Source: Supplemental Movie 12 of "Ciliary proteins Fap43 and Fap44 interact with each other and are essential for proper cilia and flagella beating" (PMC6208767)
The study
The authors disrupt genes for ciliary proteins in the ciliate Tetrahymena thermophila and compare swimming and cilia beating between wild-type and mutant cells. The genes include FAP43, FAP44, and DYH6 and DYH7, which encode the two dynein heavy chains of the two-headed inner dynein arm I1.

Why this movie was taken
It belongs to the high-speed recordings of beating cilia on live cells. The cell is most likely a DYH7 knockout (DYH7coDel); a DYH6 knockout (Movie 11) cannot be excluded. Cells were partly immobilized in 10% Ficoll on a poly-L-lysine-coated slide and filmed with a 63x oil lens at 200 frames per second. Single panel, grayscale transmitted light, no fluorescent marker, 100 frames. No clock, scale bar or label is visible in the frames supplied, and cell orientation is not given.

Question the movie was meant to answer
How do the cilia of this mutant move, and do they all move in the same way?

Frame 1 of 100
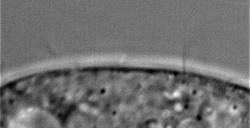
This is the edge of a living *Tetrahymena*, a ciliate that swims with hundreds of cilia rooted in rows of basal bodies beneath its cortex. In each motile cilium, dyneins on the nine outer doublets slide neighbouring microtubules, and regulation of where and when they pull turns sliding into a travelling bend. In wild-type cells this gives a stiff power stroke, then a curled recovery stroke close to the surface, with neighbours slightly out of step as metachronal waves. Outer arms mainly supply power and beat frequency, while inner arms shape the bend. The two-headed arm I1 (dynein f) also takes part in regulation, and this cell, probably a DYH7 knockout, should lack one of its heavy chains; the test is how its cilia bend and whether they all behave alike.

At this instant one cilium stands nearly straight and upright from the cortex, while a fainter, oblique segment, probably part of another cilium, lies over a distant stretch. The cortex is smooth and intact, and the cytoplasm holds granules and large rounded compartments, probably food vacuoles. One frame cannot tell a paused cilium from one caught mid-stroke, and the bare-looking stretches may simply hold cilia out of focus or lying against the surface.

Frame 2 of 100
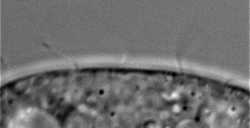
The upright cilium is beating, not paused: within one frame, about 5 ms if every recorded frame was kept, its lower shaft has swung from vertical to a clear lean while its base stays anchored in the cortex. Granules and cortex have shifted slightly the same way, so the whole cell moved a little, but the shaft moved farther than they did. Active dyneins are therefore still bending this axoneme. Its distal part is too faint to show whether the shaft is straight or curved.

The distant oblique segment now resolves as part of a long cilium that can be traced, with gaps, back to the cortex, supporting the earlier guess. It leans much farther over than its neighbour, toward the same side. The two cilia may be at different phases of a similar stroke, as in a metachronal wave, or bending differently. With cell orientation unknown, neither power nor recovery stroke can be assigned, and so brief a movement reveals no I1 defect.

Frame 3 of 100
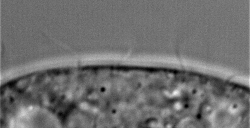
Neighbouring cilia on this cell are now moving in different directions, so their dyneins are not all bending the axonemes the same way at the same instant. The once-upright cilium leans only slightly farther than before, beyond the cell's own shift. The distant, strongly tilted cilium appears to swing back: its basal stretch is more erect and its faint outer part lies farther from the cortex. Its dark distal segment has faded, perhaps by leaving the focal plane. Between them, a short visible piece of a third cilium has tipped the opposite way from the first.

These differences could be successive phases of one stroke, as in a metachronal wave, or poor coordination between cilia; a full cycle is needed to separate them, and neither yet points to loss of I1. The cortex and granules have moved together, mainly outward, so the whole cell has shifted. A jump this fast is more likely shaking of the microscope than thrust from the cilia, because other recordings from this study shake in the same way.

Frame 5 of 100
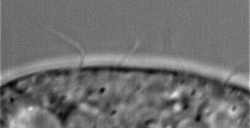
The distal cilium is now bending in two directions along its length: over about 10 ms its base has swung upright and slightly past vertical, while its outer part still leans the other way, joined by a sharp bend just above the cortex. Its basal and distal regions are therefore at different stages of the beat, as expected if dynein activity is regulated along the axoneme. This supports the earlier reading that it was swinging back; whether the bend travels tipward is still to be seen.

The once-upright cilium moved the opposite way, its lower shaft leaning farther and its outer part curving back more upright, before most of it faded, probably leaving the focal plane. The third cilium and another beyond the once-upright one show longer stretches, both tilted away from that cilium's lean. These differences still fit either metachrony or poor coordination. The cell drew slightly inward, then its granules smeared, so it jitters rather than drifting steadily outward.

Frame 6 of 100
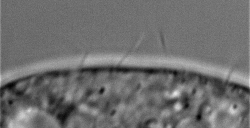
The third cilium has straightened: about 5 ms ago its outer part curved up more steeply than its base, and it is now an almost straight shaft, tilted as before and traceable farther out. Its outer region has swung over into line with the base, as expected if dynein-driven bending reached the outer axoneme after the base. That could mean a bend leaving through the tip, but one step does not show it travelling.

The strongly bent cilium continues to swing at its base, now slightly farther past vertical. Its outer part, though very faint, still trails the other way, so the bend persists and base and tip remain out of step. Where the once-upright cilium had faded, a straight outer segment has reappeared, leaning toward the third cilium in line with the same root. It is therefore probably the same cilium, which left focus rather than stopping, so the strokes have an out-of-plane component. These neighbours still differ in lean and shape, but without a full cycle, metachrony and loss of coordination remain indistinguishable.

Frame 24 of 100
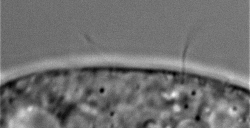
Over the past 90 ms these cilia alternate a bent return with a straight swing, so the remaining dyneins, presumably including the outer arms, sustain whole strokes in this probable I1 mutant. In the strongly bent cilium the bend moved from low on the shaft out to the tip within about 25 ms, and the straightened shaft then swung back through vertical. The third cilium, already straight, crossed vertical about 30 ms after the last note and swung on to lean roughly 45 degrees the opposite way, where it still lies.

The once-upright cilium did more. It leaned over, then its base tipped back low along the cortex while a bend ran outward, and it is now upright again as a long, gently curved shaft: nearly one full beat about 115 ms after it first stood upright. The third cilium has not yet made its return in that time, so these neighbours share stroke shapes but apparently not pace.

A straight swing followed by a bent return resembles the power and recovery strokes known in *Tetrahymena* [PMC7987202], although the cell's orientation is unknown.

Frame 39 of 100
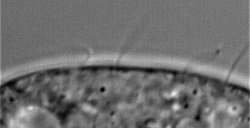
The most distal cilium, the one that was strongly bent at the start, forms its hook again, so dynein activity is once more passed from base toward tip. Its base passes vertical about 155 ms after it last did so, and over the latest 15 ms the sharp bend climbs from just above the cortex to well clear of it, the outer part still trailing. This time the base tips much farther, roughly 50 degrees from vertical instead of about 30, so successive strokes of one cilium are not identical.

Its neighbours run the same kind of stroke on different schedules. The third cilium swung back through vertical as a hook and unrolled into the straight lean it had about 140 ms earlier, completing a beat. The once-upright cilium swept straight across vertical, then tipped back low over the cortex and now carries a bend outward; its base repeats this return after only about 105 ms. The cilium beyond it, upright some 150 ms ago, is still rising slowly from a low lean.

Unequal cycle times, rather than phase alone, now seem to separate these neighbours. The cell holds its place.

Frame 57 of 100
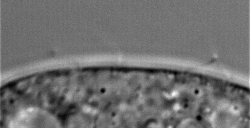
The cilia share one kind of stroke but not one frequency. The once-upright cilium is in nearly the same low, hooked state as about 90 ms ago, and it has made exactly one beat since: it rose to vertical, swung over straight, tipped back along the cortex and carried its bend outward again. The third cilium leaned over and has just brought its base upright with its faint outer part trailing, a hook it last formed about 140 ms ago. The cilium beyond them passed vertical about 175 ms after its previous passage and leaned over. Assuming 200 frames per second, that is about 11, 7 and under 6 beats per second.

The most distal cilium unrolled its hook, leaned far over and is turning back, close behind the third cilium.

A metachronal wave needs neighbours to keep a steady lag, which cilia beating at such different rates cannot do. The remaining dyneins, probably without intact I1, still build and propagate bends, so the axonemes work; what varies is how fast each cycle turns over. Loss of I1, uneven loading by the viscous medium or slide, and normal variation could each contribute.

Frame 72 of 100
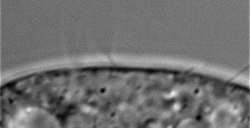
Two neighbours keep step while the others run at their own pace. The most distal cilium and the third cilium both hooked and unrolled, the distal one's base crossing vertical about 15 ms behind, and both then swung back through vertical almost together. The third cilium's base now leans over while its faint outer part stands more upright, so shaft regions remain out of step. A lag this short could reflect hydrodynamic coupling or the shared cortex.

About 25 ms ago, three cilia in succession ran from leaning one way, through upright, to leaning slightly the other way, which looked like a metachronal series. The last of the three, the once-upright cilium, is on a faster cycle: it stood upright about 95 ms after its previous passage, leaned over, and the short segment now low at its root is its own base tipping into the next return. Its place in the series was therefore temporary.

The farthest cilium rises slowly from its low lean, by about 10 degrees in 20 ms, repeating the slow rise seen earlier. Beating has not visibly weakened, and no I1-specific defect can be identified without wild-type cilia for comparison.

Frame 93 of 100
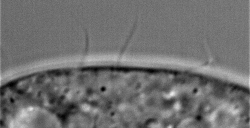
Two adjacent cilia pass through the same bend sequence with one ahead of the other, repeating an earlier cycle. About 25 ms ago both were hooked, their outer parts trailing the same way. The leading cilium has since unrolled into a long, gently curved leaning shaft; its neighbour kept a strong hook about 10 ms longer and is still straightening. The follower's base crossed vertical about 15 ms after the leader's, as it did one beat before, and both took about 145 ms over that beat, so this pair is keeping step.

The other two are not part of that rhythm. The once-upright cilium has completed another beat in about 95 ms and again lies low, carrying its bend outward along the cortex over about 15 ms. The steep segment beyond that bend is the farthest cilium, which swung slowly through vertical about 40 ms ago, some 200 ms after its previous passage, and now leans over the low one.

The remaining dyneins, probably without intact I1, therefore propagate bends of similar form and direction in all of them. What is shared is the stroke; a steady phase lag holds only for one pair.

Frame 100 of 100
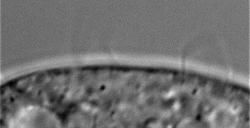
The cilium that was lagging now takes up roughly the shape its leading neighbour had about 15 ms earlier: it unrolls from a hook into a long, gently leaning shaft, then becomes more upright as it fades. The leading cilium swings its base through vertical to the opposite side within about 25 ms, its faint outer part still trailing at first, so base and tip remain out of step. This pair holds a lag over repeated beats.

Farther along, the steep segment reaches the cortex at its own root, confirming it as the slow, farthest cilium. The upright base beside it, with a faint arch beyond, is the once-upright cilium ending another low return, about 95 ms after it last had this shape.

Across about half a second the pair beats near 7 times per second, the fast cilium near 10 and the slow one near 5, with no visible decline. All are below published *Tetrahymena* rates, about 42 Hz for wild type [PMC9776847] and 21 Hz in held cells [PMC12517402], but Ficoll and immobilization could slow them. Whether the low rates and their spread come from losing I1 needs wild-type cells filmed the same way.

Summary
This *Tetrahymena* cell, probably lacking one I1 dynein heavy chain, beats its cilia throughout about 0.5 s, assuming 200 frames per second. Cilia stay rooted in the cortex while the remaining dyneins, presumably including the outer arms, slide the doublets. Regulation along the axoneme turns that sliding into bends that travel from base to tip: in one cilium a bend runs out within about 25 ms early on, and again around 190 ms. Four cilia can be followed over two or more beats. Each alternates a straight swing one way with a bent return, but two take about 140 ms per beat (near 7 per second), one about 95 ms (near 10) and one about 175–210 ms (near 5). The two slower neighbours of the fast cilium on one side keep step, one trailing the other by about 15 ms in the last two returns and 35 ms in an earlier one. The cell stays in place, and beating does not visibly weaken.

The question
The movie answers largely for these four cilia. They move with similar strokes: straight through vertical, then back with a hook whose bend moves outward, sometimes low over the cortex (frames 5–11, 24, 39, 57 and 93). They do not all move in the same way in time. Only one adjacent pair holds a steady rhythm together (frames 57–100); the fast and slow cilia drift relative to it, so the graded leans near frame 67 are temporary and do not show metachrony along this stretch. Single cilia also vary, since one tips much farther in its second return (frame 39) than in the others. In wild-type *Tetrahymena*, cilia beat with metachrony [PMC9776847], so uneven rates fit a coordination defect, but without wild-type cilia in the same medium and with genotype inferred, it cannot be assigned to I1.

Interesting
First, cilia probably beat out of plane. Around frame 5, one shaft changes contrast from dark base to bright outer part, and shafts often vanish mid-stroke. I am fairly confident that depth changes, but not whether I1 loss alters them. Fast multi-plane imaging of mutant and wild-type cells could tell.

Second, neighbouring cilia differ twofold in beat rate, and the slow cilium's straight shaft leans over its fast neighbour during the latter's low return. I am confident of the rates, but contact or hydrodynamic drag between them is a guess. Measuring the spread of rates within wild-type, mutant and rescued cells in the same Ficoll would test whether I1 matters. The fast cell jitter is not evidence either way: it consists of tones near 50 and 82 cycles per second, far above these beat rates and present in other recordings, so it is probably microscope vibration.

Third, the large rounded compartments may be food vacuoles, suggesting that this mutant's oral cilia still support feeding. This is a guess, since neither contents nor uptake are visible. India ink or fluorescent-bead uptake, compared with wild type, would test it.

